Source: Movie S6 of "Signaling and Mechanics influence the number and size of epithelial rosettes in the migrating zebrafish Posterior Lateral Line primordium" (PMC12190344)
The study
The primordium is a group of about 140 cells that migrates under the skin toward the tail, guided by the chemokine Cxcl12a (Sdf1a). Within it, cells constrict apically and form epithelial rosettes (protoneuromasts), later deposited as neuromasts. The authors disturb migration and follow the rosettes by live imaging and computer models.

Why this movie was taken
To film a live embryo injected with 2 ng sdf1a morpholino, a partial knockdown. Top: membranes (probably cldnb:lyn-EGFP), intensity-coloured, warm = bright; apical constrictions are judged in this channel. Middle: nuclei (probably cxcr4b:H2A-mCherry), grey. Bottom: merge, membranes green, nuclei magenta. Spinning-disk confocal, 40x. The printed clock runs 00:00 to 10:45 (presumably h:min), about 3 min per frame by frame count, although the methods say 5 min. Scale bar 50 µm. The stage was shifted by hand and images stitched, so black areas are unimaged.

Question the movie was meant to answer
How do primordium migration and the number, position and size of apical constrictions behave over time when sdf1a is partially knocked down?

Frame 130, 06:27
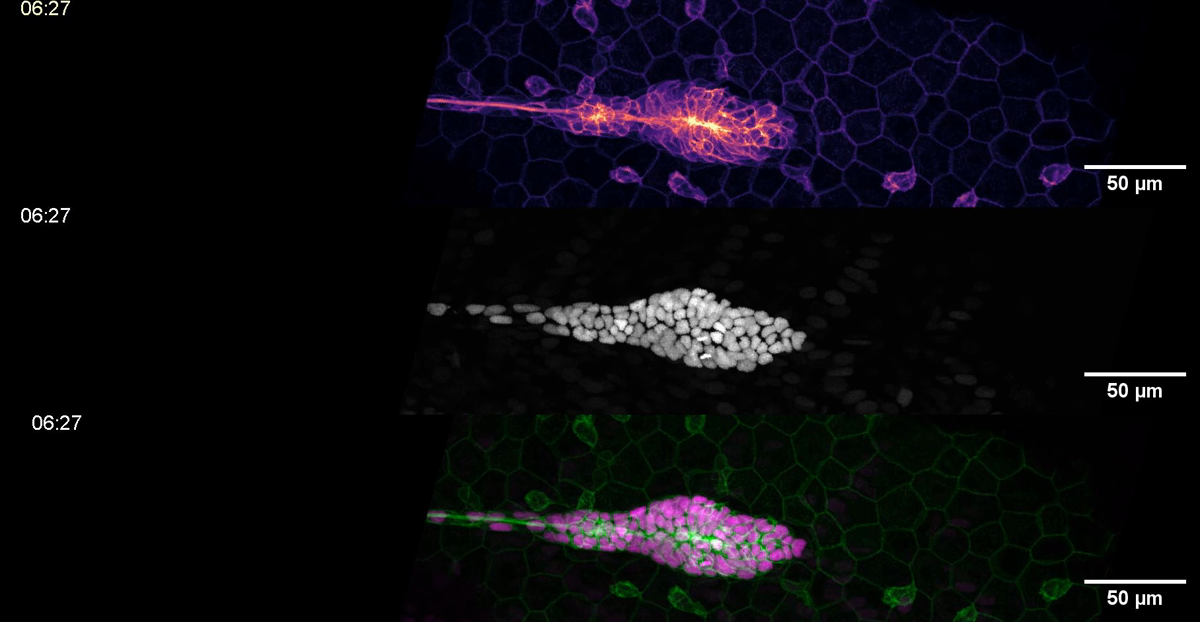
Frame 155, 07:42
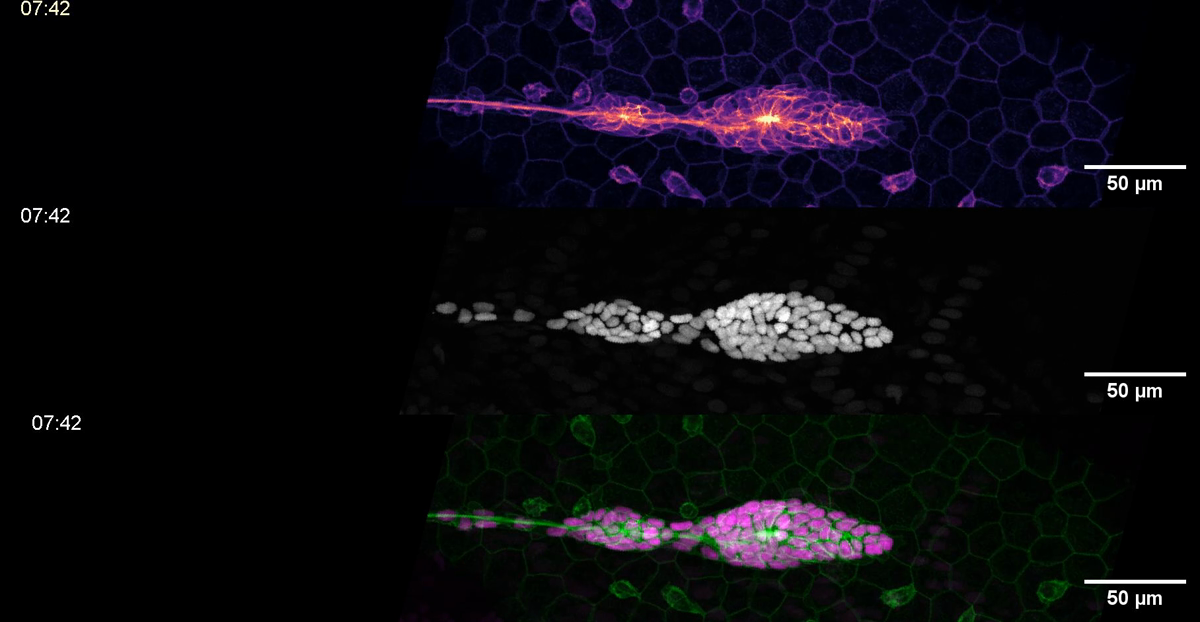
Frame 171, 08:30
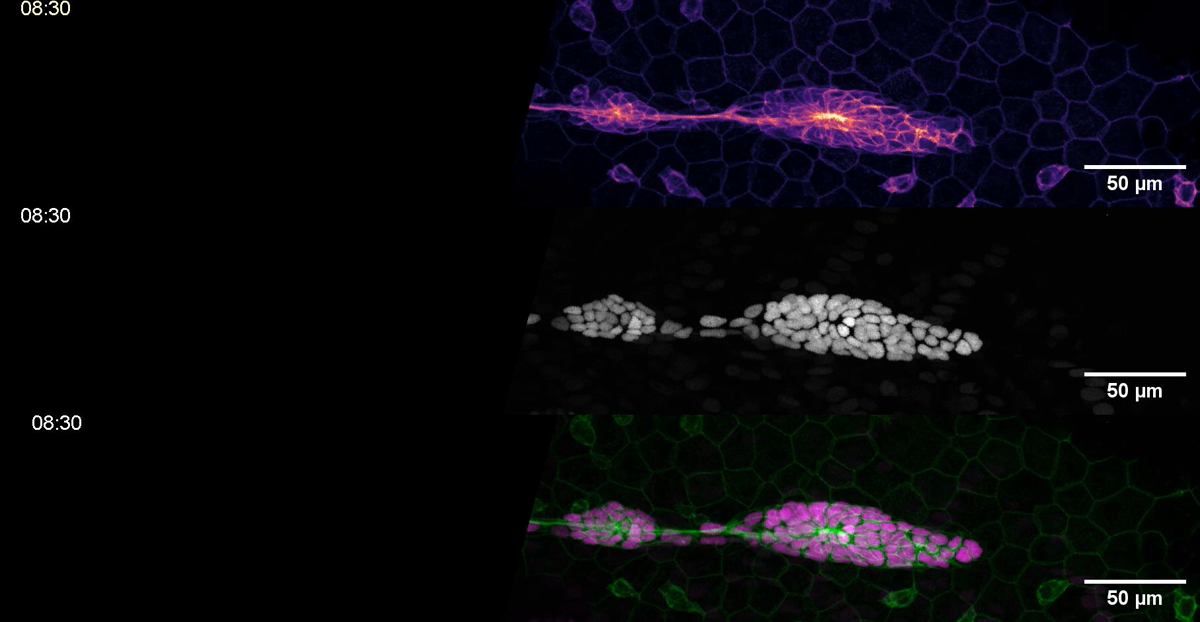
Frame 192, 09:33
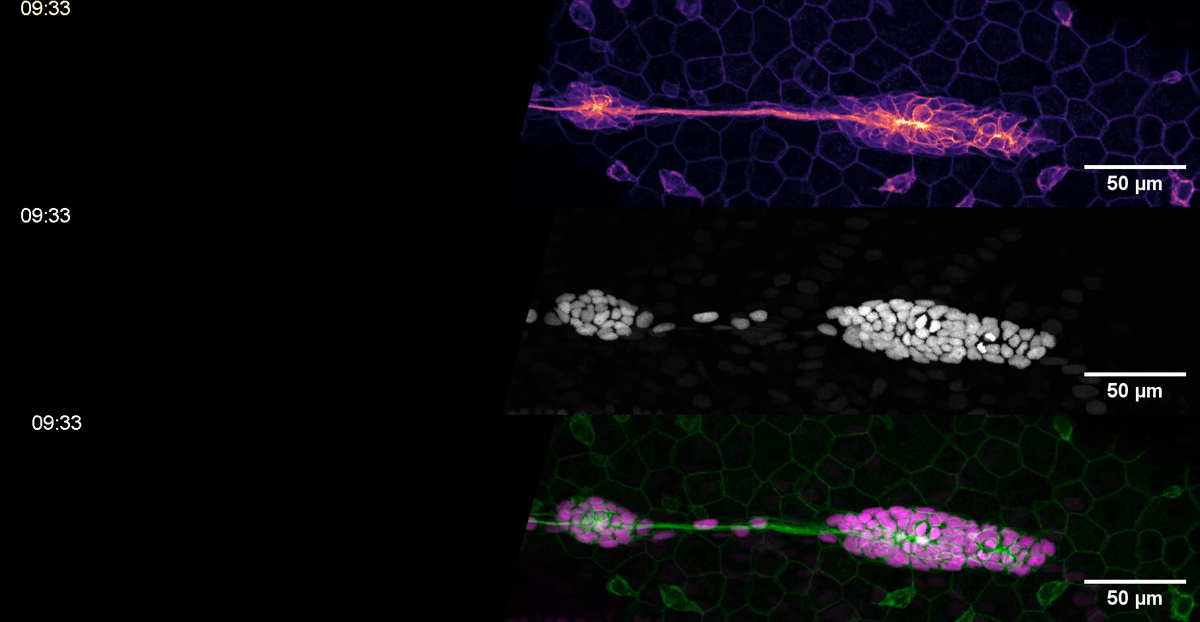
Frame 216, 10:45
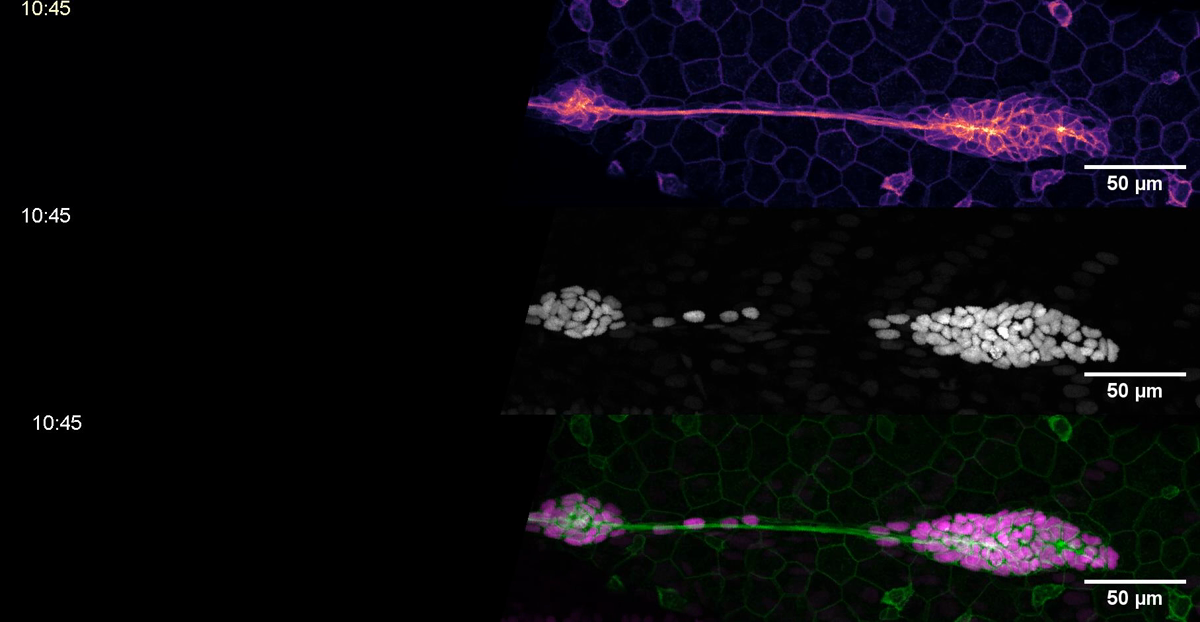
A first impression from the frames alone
The deposited protoneuromast slides backward although a continuous strand still links it to the advancing group. Seen (notes, relative to skin): the protoneuromast slips ~20 µm back after 07:42, and several strand nuclei drift back late, while the strand to the primordium stays straight and continuous. A taut forward strand should pull it forward, so the motion is unexpected. According to the notes, the control neuromasts did not slip. Inference: older trailing cells may pull harder, the neuromast may crawl back, or it may recoil elastically after towing. Cells depleted of Cxcl12a guidance could also hold position poorly.

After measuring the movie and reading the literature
Newly deposited sense organ slips back toward head
In 2 of 6 deposited lateral line organs followed, each in an embryo with disturbed guidance, the organ moved 15-21 µm back toward the head relative to the skin, which is farther than the deep tissue (probably muscle) that was also sliding back under the skin; what moves it is untested.

What could not be tested comes first. No strand was cut, no protrusions were scored, and there is one embryo per condition, so the cause is open. The claim kept is about motion: 2 of 6 deposited neuromasts move back relative to skin, and both also move back relative to deep tissue (2 of 5 with that reference).

In the sdf1a-morphant movie the deposited neuromast halts at frames 150-165, then its apical centre moves 46 px rostrally by the end. Tracking its nuclear pattern agrees. Skin shifts about 4 px, so the slip is about 21 µm relative to skin over 2.5 h. It starts near 08:12, later than first reported, and the stage shift contributes at most 1 px.

Skin is not the only reference. Faint deep nuclei, probably muscle, slide rostrally beneath the skin throughout, by about 18 px in the same window. The first reader named equal deep drift as a refutation. The drift is present but smaller: 11-14 µm of slip remains against typical deep nuclei, and 7-9 µm against the fastest one. A layer lying between skin and muscle moved farther than both, so neither carriage nor parallax explains everything. Whether deep tissue carries the neuromast at all is unclear, because the neuromast stood still before frame 165 while deep nuclei already drifted.

In the heat-shocked sdf1a embryo (S2), which also has deep drift, one neuromast slips 50-53 px while local deep nuclei move 24-32 and skin 2-6; its sister moves 3 px forward. In the control-morpholino embryo (S5) neither neuromast slips; the second creeps forward 16 px. S7 shows no slip in its last 40 minutes, and S1 is too short. Occurrence under both low and excess Cxcl12a gives no support for a specific loss-of-guidance effect.

By eye, onset matches the opening of the nuclear bridge to the primordium. I infer relaxation of a rear stretched by towing, at 0.35. Against it, speed rises again at the end, four neuromasts show no slip, and the tissue behind leaves the field at frame 167. Active crawling remains open. The idea that a taut strand should pull forward rests on an unmeasured tension; interneuromast cells run beside the nerve, so the line need not be a tow rope.

The paper does not report the motion in the parts read. It marks this rosette 'stable', tracks other constrictions and notes that deposited neuromasts leave the frame. The nearest opened result is neuromasts falling apart in sox2/sox3 morphants, not an intact rosette moving back. This is a modest lead.

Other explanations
A. Passive carriage on sliding deep tissue. FOR: same direction; both slips are in the two embryos with the largest drift. AGAINST: neuromast exceeds the deep nuclei (S6 -46 vs -17 to -20 px; S2 -50 to -53 vs -24 to -32); S2 sister moves +3 px while deep tissue there moves about -24 to -32; S5 neuromast 1 moves +5 px while deep boxes read +1, -4, -6; S6 neuromast stands still at 150-165 despite drift. Full explanation 0.15. Caveat: tissue directly under the neuromast could not be tracked, and deep drift near x 400-600 was variable (-0.17 to -0.37 px/frame).
B. Depth parallax from slow yaw. A layer between skin and muscle should shift by an intermediate amount, not more. 0.05.
C. Active rearward crawling. FOR: sustained for 2.5 h, irregular speed. AGAINST: no protrusion test made. 0.25.
D. Rounding moving the centroid. FOR: cluster rounds up. AGAINST: apical centre and nuclear pattern move by the same amount. 0.1 alone.
E. Specific effect of low Cxcl12a. AGAINST: seen also with excess cxcl12a; one embryo each. 0.1.
Premise: the bright line need not be a tow rope. Interneuromast cells run beside the lateral line nerve (PMC13286361), so it may include nerve/glia (inference).

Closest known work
Nearest opened: PMC12190404 (passages): in sox2/sox3 morphants poorly formed neuromasts fall apart after deposition and cells rejoin the primordium. Same: unstable deposition. Different: dissolution, not an intact rosette moving back.
PMC12190344 (source, opened) and PMC13405218 (published version, passages): same system, possibly the same embryo; no post-deposition motion found.
PMC13286361 (opened, passages): lama5 loss gives gaps and hypermotile cells in the interneuromast chain; no neuromast slip found.
PMC7688310 (opened, passages): primordium migrates against skin as well; no slip found.
PMC1847803, PMC8631670: abstract snippets only.
Left as new: an intact deposited rosette moving rostrally beyond both skin and deep tissue, in 2 of 5 neuromasts. The search covered open-access papers only.

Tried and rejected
Stitch jump at 166/167: at most 1 px. Skin/stage drift: about -4 px. Edge change only: rejected by constriction and nuclear tracking. Parallax: predicts an intermediate shift. 
Failed or unused: a check deep box b (late) and box e (clipped edge); the deep control in a check crashed and was redone; one skin and one deep box; two S2 deep boxes in a check, replaced in a check. The nucleus behind the neuromast (546 to 534 px) lies at the image edge and is not evidence on the rear strand. S2 µm values assume its unlabelled bar (156 px) is 50 µm. 
Tracker positive control: forward motion of the primordium and of S5 neuromast 2. 
Withdrawn from my first version: that deep drift 'carries' the neuromast, and that slip simply follows deep drift; S5 has mild early drift (about -0.1 to -0.3 px/frame) without slip, and the S2 sister does not slip.

